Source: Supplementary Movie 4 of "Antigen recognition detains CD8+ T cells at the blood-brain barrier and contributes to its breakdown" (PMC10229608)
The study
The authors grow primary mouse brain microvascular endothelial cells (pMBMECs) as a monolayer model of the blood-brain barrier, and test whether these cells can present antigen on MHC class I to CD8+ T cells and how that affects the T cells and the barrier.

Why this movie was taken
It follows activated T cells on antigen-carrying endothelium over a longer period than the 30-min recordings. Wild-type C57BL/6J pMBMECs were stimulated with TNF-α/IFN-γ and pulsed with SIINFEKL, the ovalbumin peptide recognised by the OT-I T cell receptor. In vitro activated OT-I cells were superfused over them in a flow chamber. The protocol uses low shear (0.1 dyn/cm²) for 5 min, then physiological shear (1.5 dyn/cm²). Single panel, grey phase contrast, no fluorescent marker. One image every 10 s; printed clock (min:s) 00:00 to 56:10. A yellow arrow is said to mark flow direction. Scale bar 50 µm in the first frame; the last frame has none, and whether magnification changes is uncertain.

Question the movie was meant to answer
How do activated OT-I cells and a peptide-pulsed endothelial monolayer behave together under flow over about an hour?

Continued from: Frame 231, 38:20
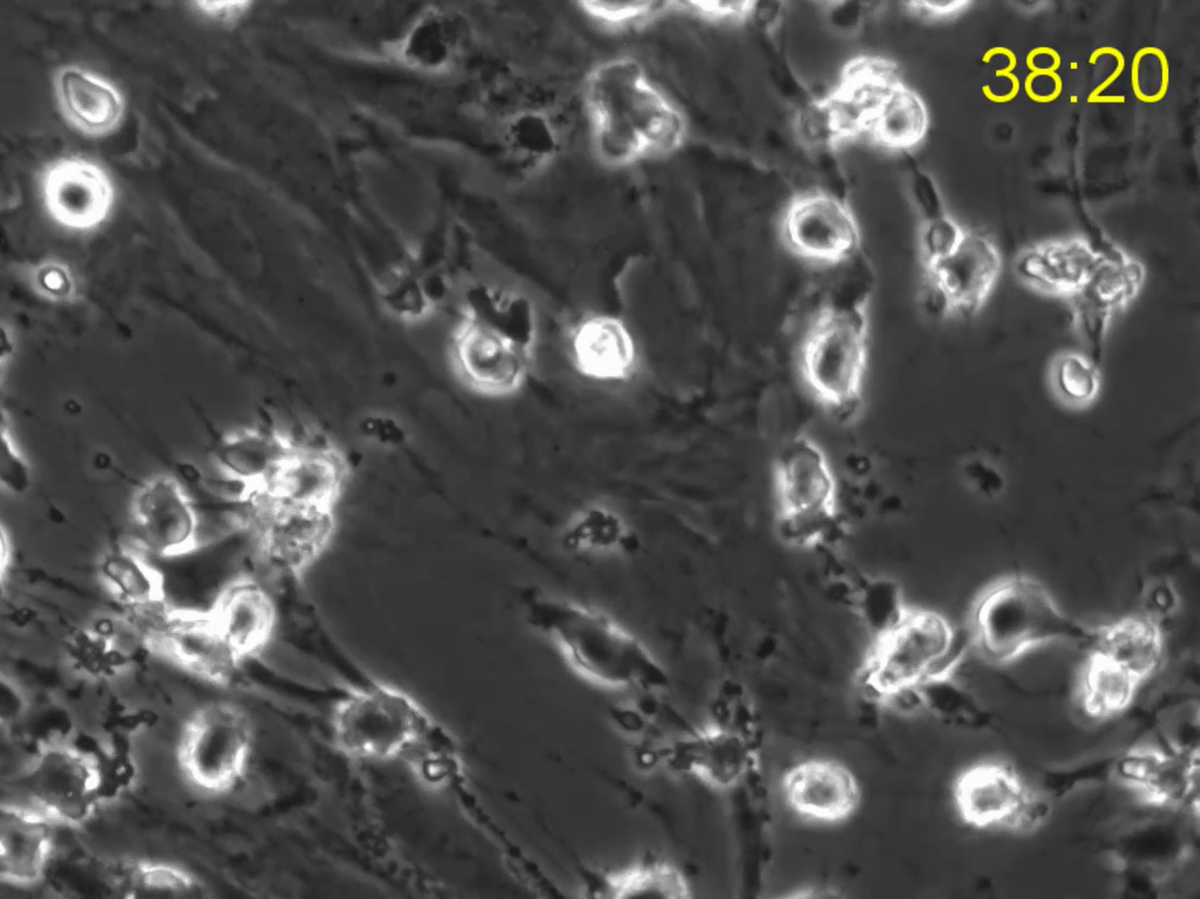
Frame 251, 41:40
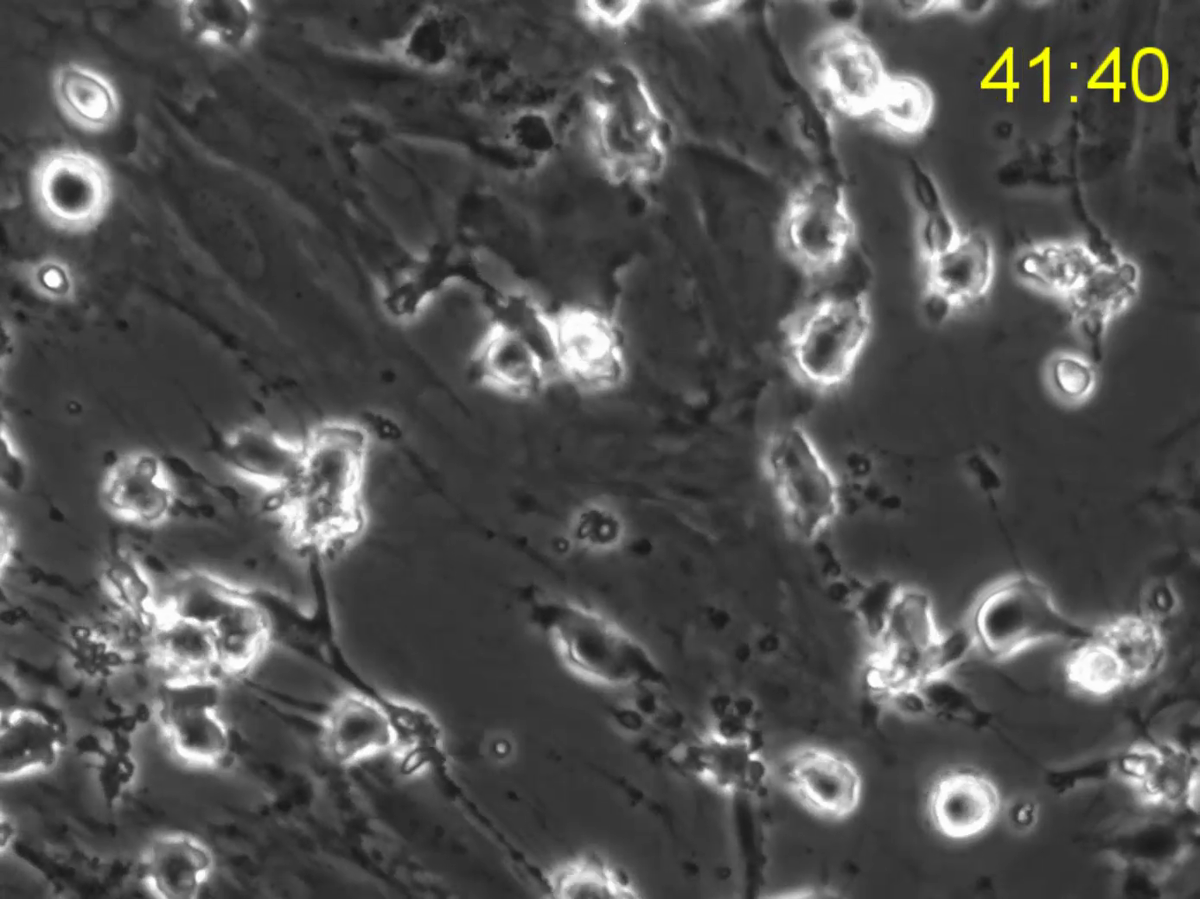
The endothelium in the left cluster is pulling apart again, its last film drawn into cables. The dark sheet still spanning the upper blebbed mass, the rounded dark cell and the lower group lets go of the dark cell by about 39:30. Its bright edge then sweeps back toward the lower group by 40:00, leaving a taut, Y-shaped strand that thins more slowly. Fast release followed by slow thinning fits tension recoil around surviving anchors; flow alone would not keep a branched cable taut. The freed dark cell rounds and indents, while the upper mass compacts.

Beside the central pair, after 40:30, a new tear leaves a dark cord joining both cells to a fragment in the neighbouring sheet. The right-hand cell tapers, rounds and roughens again, so my suggestion that it was dying is weaker.

Some presumed OT-I cells free themselves from remnants: the upper-right lobed mass resolves into two round cells, and a lower-right cell rounds up, leaving a small vesicle behind. The main gap barely widens.

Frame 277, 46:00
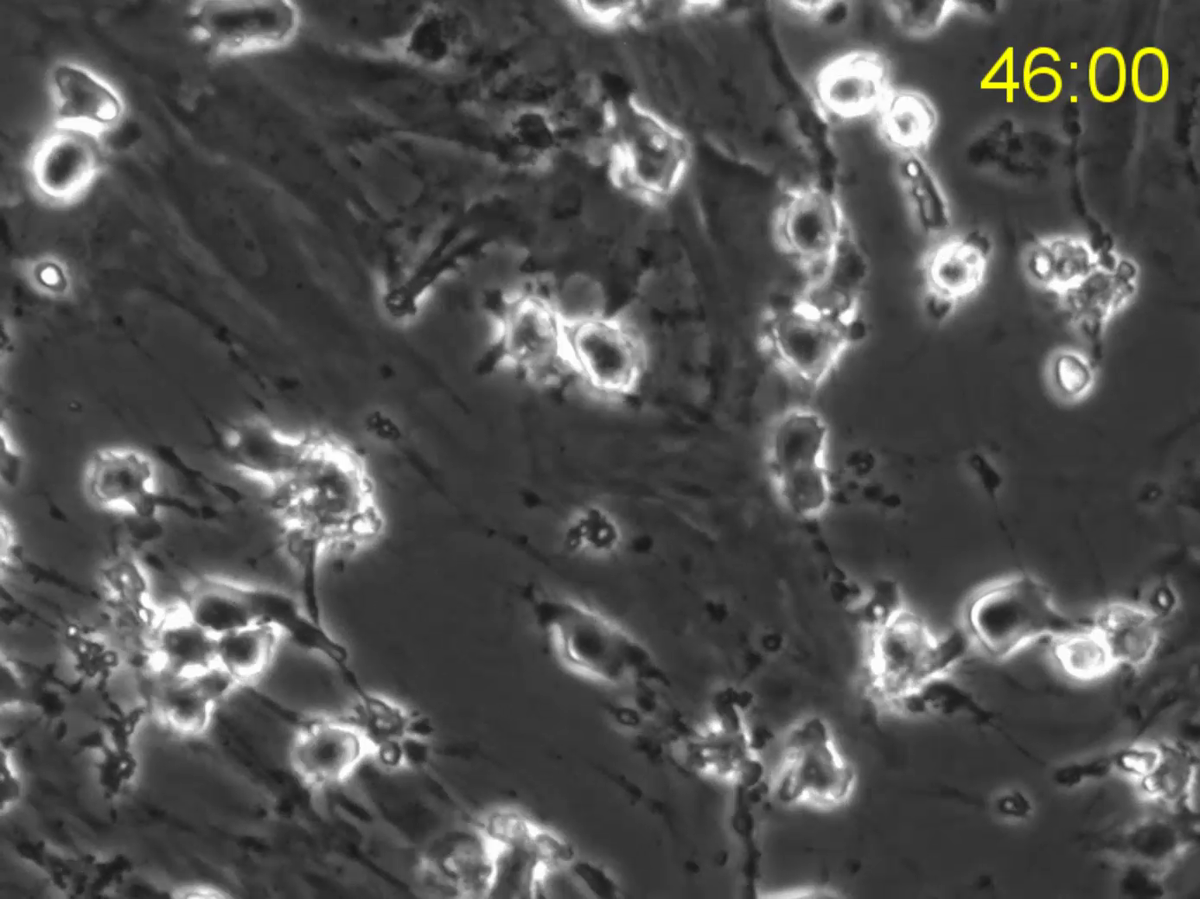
The OT-I cells remain mobile around an almost static main wound, and one loses its hold and is carried off. A round, bright cell at lower right shifts about one diameter toward a neighbouring cell at roughly 10 µm/min, touches it by 43:30 and climbs over it by 44:50. It rides on the far side at 45:20, lies some 10 µm further along at 45:30 and is gone at 45:40, leaving only the neighbour, now lobed. The early, slow approach could be crawling or creeping under shear; the sudden final displacement fits a weakly attached, unspread cell rolling off in the flow.

Endothelial links keep failing. The cord beside the central pair persists to 45:20 but has parted by 46:00, leaving a frayed stub. In the left cluster, the tail beyond the freed dark cell is largely lost by 43:10, while the branched cable thins but holds. The cells there gather into a tight, dark-centred rosette, perhaps pulled together by remnants or adhering to one another. The right-hand central cell regains a crisp edge, further weakening my suggestion that it was dying.

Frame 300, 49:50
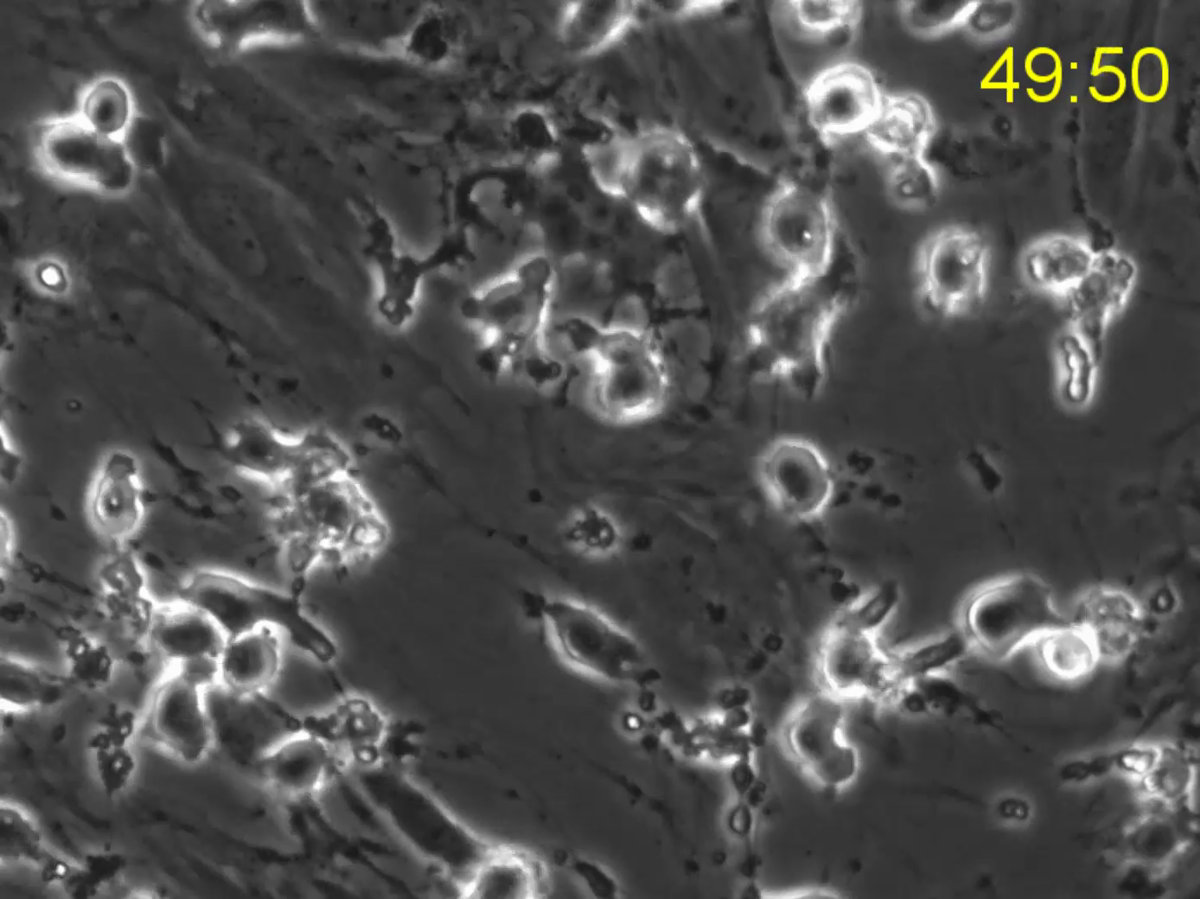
The endothelium around the central pair is now breaking up, while the OT-I cells there free themselves and move. Beside the pair, film that still spanned the area around the old cord at 46:00 gains pale, scalloped openings along its edge, turns granular from about 48:00 and by 49:50 is a ragged lace of dark beads, branched threads and openings. This resembles the earlier losses, so contraction of dying endothelium probably continues, although the main gap barely widens.

The right-hand central cell rounds and parts from its neighbour by 47:20, then pushes out a dark lobe at 48:00 and shifts about half a diameter into it by 49:50. This lobe-then-body sequence fits active crawling and argues against my suggestion that it was dying.

Remaining tethers also fail. At upper right, the rod linking two cells to a third lets go by 47:20 and shortens toward the pair. The left cluster's cable holds to 49:10 but has largely gone by 49:50. The rosette there loosens as its lower cell elongates, so its tight packing was transient.

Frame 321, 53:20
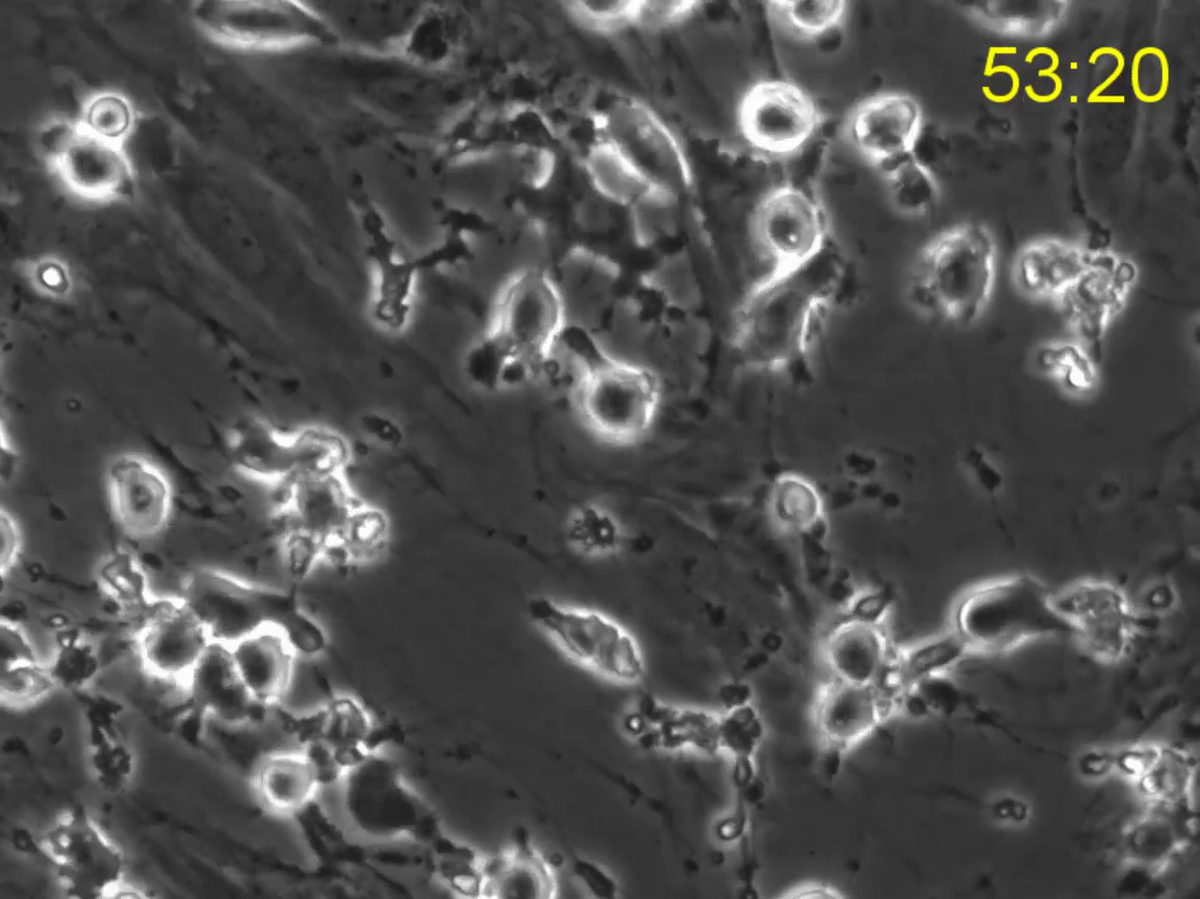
The OT-I cells are loosening from the remnants and from one another, and another one detaches. At lower right, the bright round cell against a larger, dark-centred neighbour brightens further by 51:00, draws away from the granular remnant behind it by 52:00, slides several micrometres along the neighbour's edge at 52:50 and is gone by 53:00. It leaves toward the same side as the cell lost at 45:40, so rounding, lifting and removal by flow is the likely sequence.

Other cells still move or remodel. The upper-right pair separates, one member shifting by about one diameter, while a lobed cell below draws in against its neighbour. Above the central pair, a round granular cell flattens from about 50:30 and lengthens along a surviving strand. It is probably spreading along that strand, though an endothelial remnant under tension could look similar. The central pair keep crisp rims.

A dark endothelial strip at lower left steadily contracts into a compact body, and the spindle-shaped body in the main gap turns vesicular. A ring-shaped cell beside the gap shrinks by about a third. A dark film begins to spread beside it where a strip of endothelium survives, so it may be spreading or slipping beneath that strip rather than dying.

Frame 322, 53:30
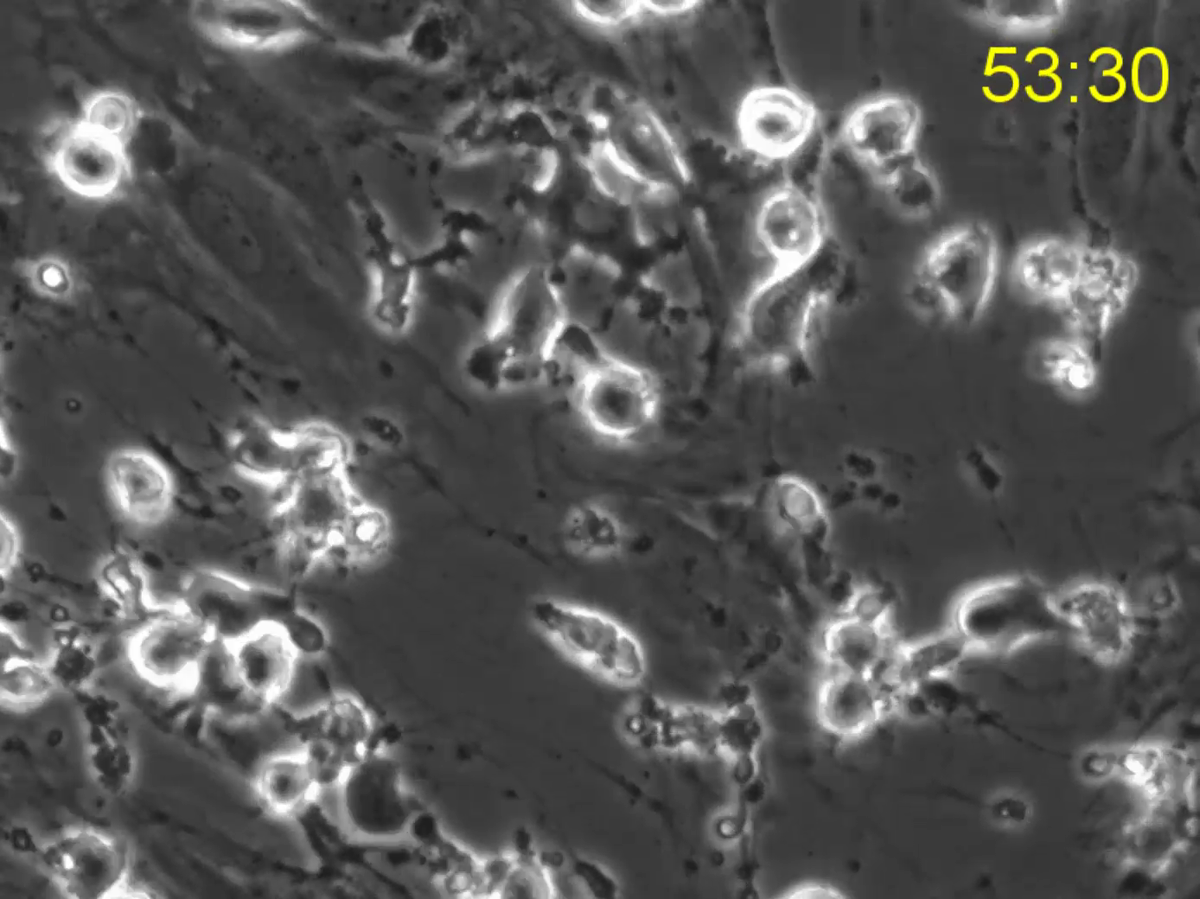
The OT-I cells remain attached in slightly new shapes, and the barrier has not measurably changed. This image probably follows a short pause in recording: background brightness rises by about 9%, the endothelium softens, and the cells differ by what normally takes some twenty to thirty seconds.

The left member of the central pair goes from an oval to a body tapering to a point, still joined to the same dark remnant. The isolated cell above the left cluster looks rounder than its former upright oval. A ring-shaped cell at lower left draws out toward its large, dark-centred neighbour. Small shape changes without travel fit cortical actin remodelling in living, anchored cells, though the tapering of the central cell is the only one too large for focus to explain.

In the left cluster, one cell becomes rounder and brighter while the dark cell between it and its neighbour fades. Halos strengthen across the field, so I would not call this spreading or lifting. The endothelial strands, beaded lace and gap edges keep their places, so no new tear or detachment is evident.

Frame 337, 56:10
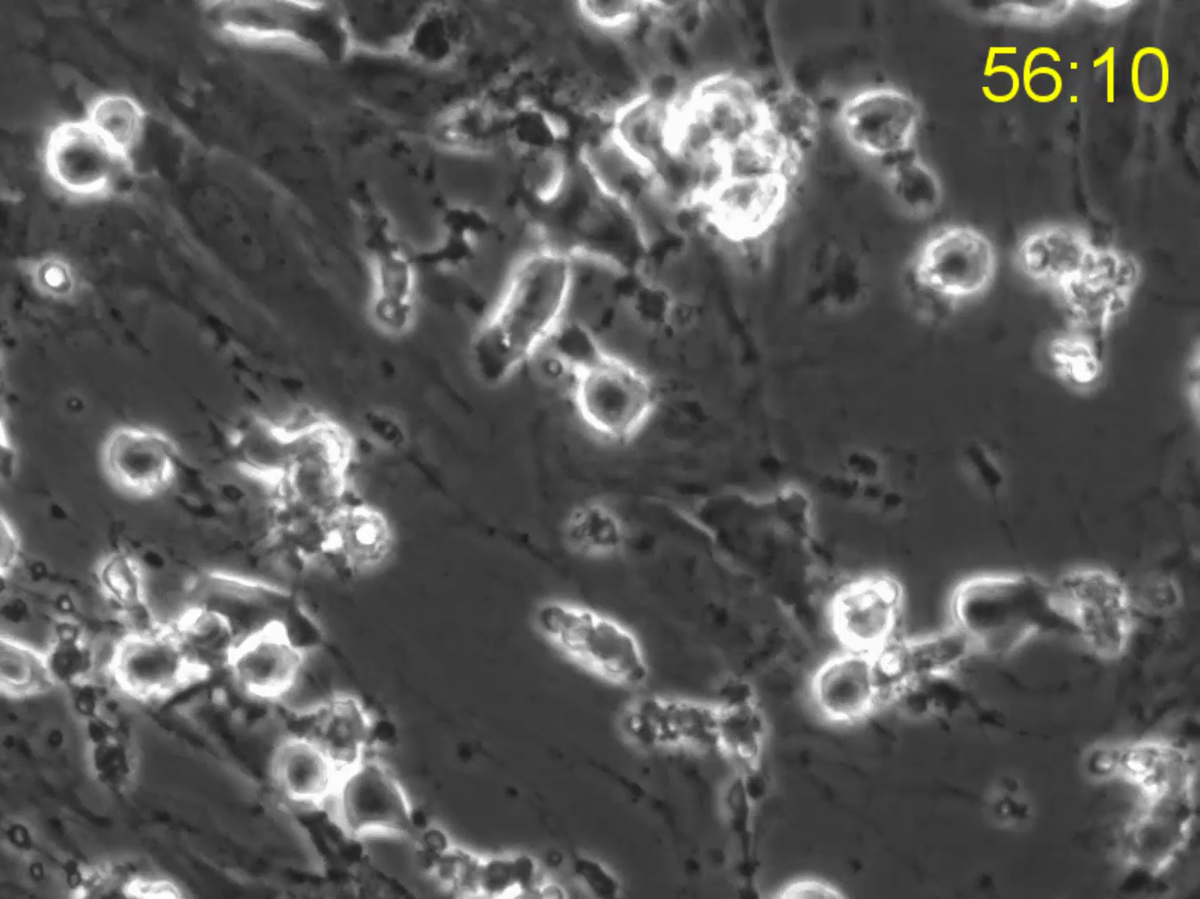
The endothelial remnants contract once more, this time sweeping attached cells together. At upper right, the lobed body below the two round cells keeps its lower foot until about 54:40, narrows by 55:10, and lets go and rounds up by 55:40. By 56:10, twenty seconds after the image before it, it and both round cells are packed into one bright clump against the oval cell beside them, while much of the beaded lace nearby has gone. Slow thinning followed by collapse fits tension recoil after an anchor fails. The OT-I cells were therefore probably dragged by remnants, although mutual adhesion may help, and the lobed body may be endothelial, not the T cell I assumed.

Elsewhere, the left central cell becomes a smooth rod, and a granular crescent at right rounds up by 55:40. The shrinking ring-shaped cell beside the main gap has now lost its bright body, while the dark, ridged film beside it has spread to roughly 25 µm across a surviving strip of endothelium. Bright part shrinking as dark part spreads fits a cell slipping beneath that strip, but flat spreading or an endothelial origin remains possible, and simple detachment would not leave the film.

The main gap stays open as the movie ends, yet endothelium at upper left remains spread with its nucleus visible: barrier loss is extensive but uneven.

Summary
Brain endothelium forms a barrier through joined, tensioned cells. Inflammatory cytokines make it adhesive, and peptide-MHC I marks it for OT-I recognition. For the first 30 s, T cells streamed past a nearly continuous sheet. The first lasting attachment came at 00:40, cells accumulated to 04:50, and most tracked ones held when shear rose at 5 min. By 10:20 they were probing and changing shape with little travel. Endothelial injury began at about 11:50: a patch beside T cells turned granular, a gap opened at its edge at about 13:00, and it blebbed by 16:00. Between 14:30 and 16:40 T cells at the damaged right side turned dark and flat, and two dark bodies regained bright rims by 20:10 and 23:50 as the sheet retracted. From 21:40 the centre frayed, and at about 29:20 a bridge across the main gap snapped and recoiled. The main gap then changed little while remnants tore into cables, clumps and beads, with fresh breakup around the central pair at 48:00–49:50. Most T cells stayed attached; some crawled, two were carried off (by 45:40 and 53:00), and remnants probably dragged others together by 56:10. Direct killing probably started the loss, and contraction and shear probably spread it. The recording was probably interrupted before 18:10, 35:30 and 53:30, so changes across those images cannot be timed and total time is slightly longer than the clock.

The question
Activated OT-I cells arrest firmly under flow and mostly stay near their sites, probing and shifting slightly, while the peptide-pulsed endothelium beneath and between them breaks down progressively but unevenly. The movie answers this descriptive question clearly: 10:20 shows attached T cells on a mostly continuous sheet, 17:10 early local damage, 29:50 a broad gap, and 56:10 extensive loss beside surviving endothelium. It answers the mechanism only partly, because it has no control panel and no death or antigen reporter. The study's companion movies help: in the fields shown, VE-cadherin junctions are lost with wild-type OT-I cells plus SIINFEKL but persist without peptide or with granzyme B-deficient OT-I cells. That supports antigen-dependent, granzyme-linked killing, though each is one chosen field. Crossing is not established: the bright-to-dark changes at lower right and beside the gap at the end fit cells slipping beneath endothelium, but both occurred beside a failing sheet; the central cell's suspected crossing and the later lobe beside the central pair were weakened or contradicted. Permeability was not measured.

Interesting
First, visible stress did not predict death. Two dark, vacuolated endothelial areas present at 00:00 persist to 56:10, while initially smoother neighbours disappear. Antigen load or T-cell contact may matter more. Confidence is moderate for persistence, low for cause. Test: label SIINFEKL–MHC I and caspase activity, and compare contact histories.

Second, damage may spread mechanically. The bridge snapping at about 29:20 and the edge sweeping back by 40:00, both in uninterrupted stretches, suggest that dying cells pull on and tear their neighbours. Confidence is moderate for recoil, low for injury of healthy cells. Test: label junctions and death, inhibit myosin or vary shear, and check that T-cell killing is preserved.

Third, most T cells remain attached as endothelium disappears, even beside apparently bare areas. They may grip matrix or remnants, which could prolong their stay at damaged vessels. In malaria-infected mice, antibodies to LFA-1 and VLA-4 displaced antigen-specific CD8 T cells from brain vessels (PMC5131904), but whether these integrins hold cells once the endothelium is gone is untested here. Confidence is high for retention, low for what holds them. Test: image integrins and matrix, then block LFA-1 or VLA-4 after gaps form.

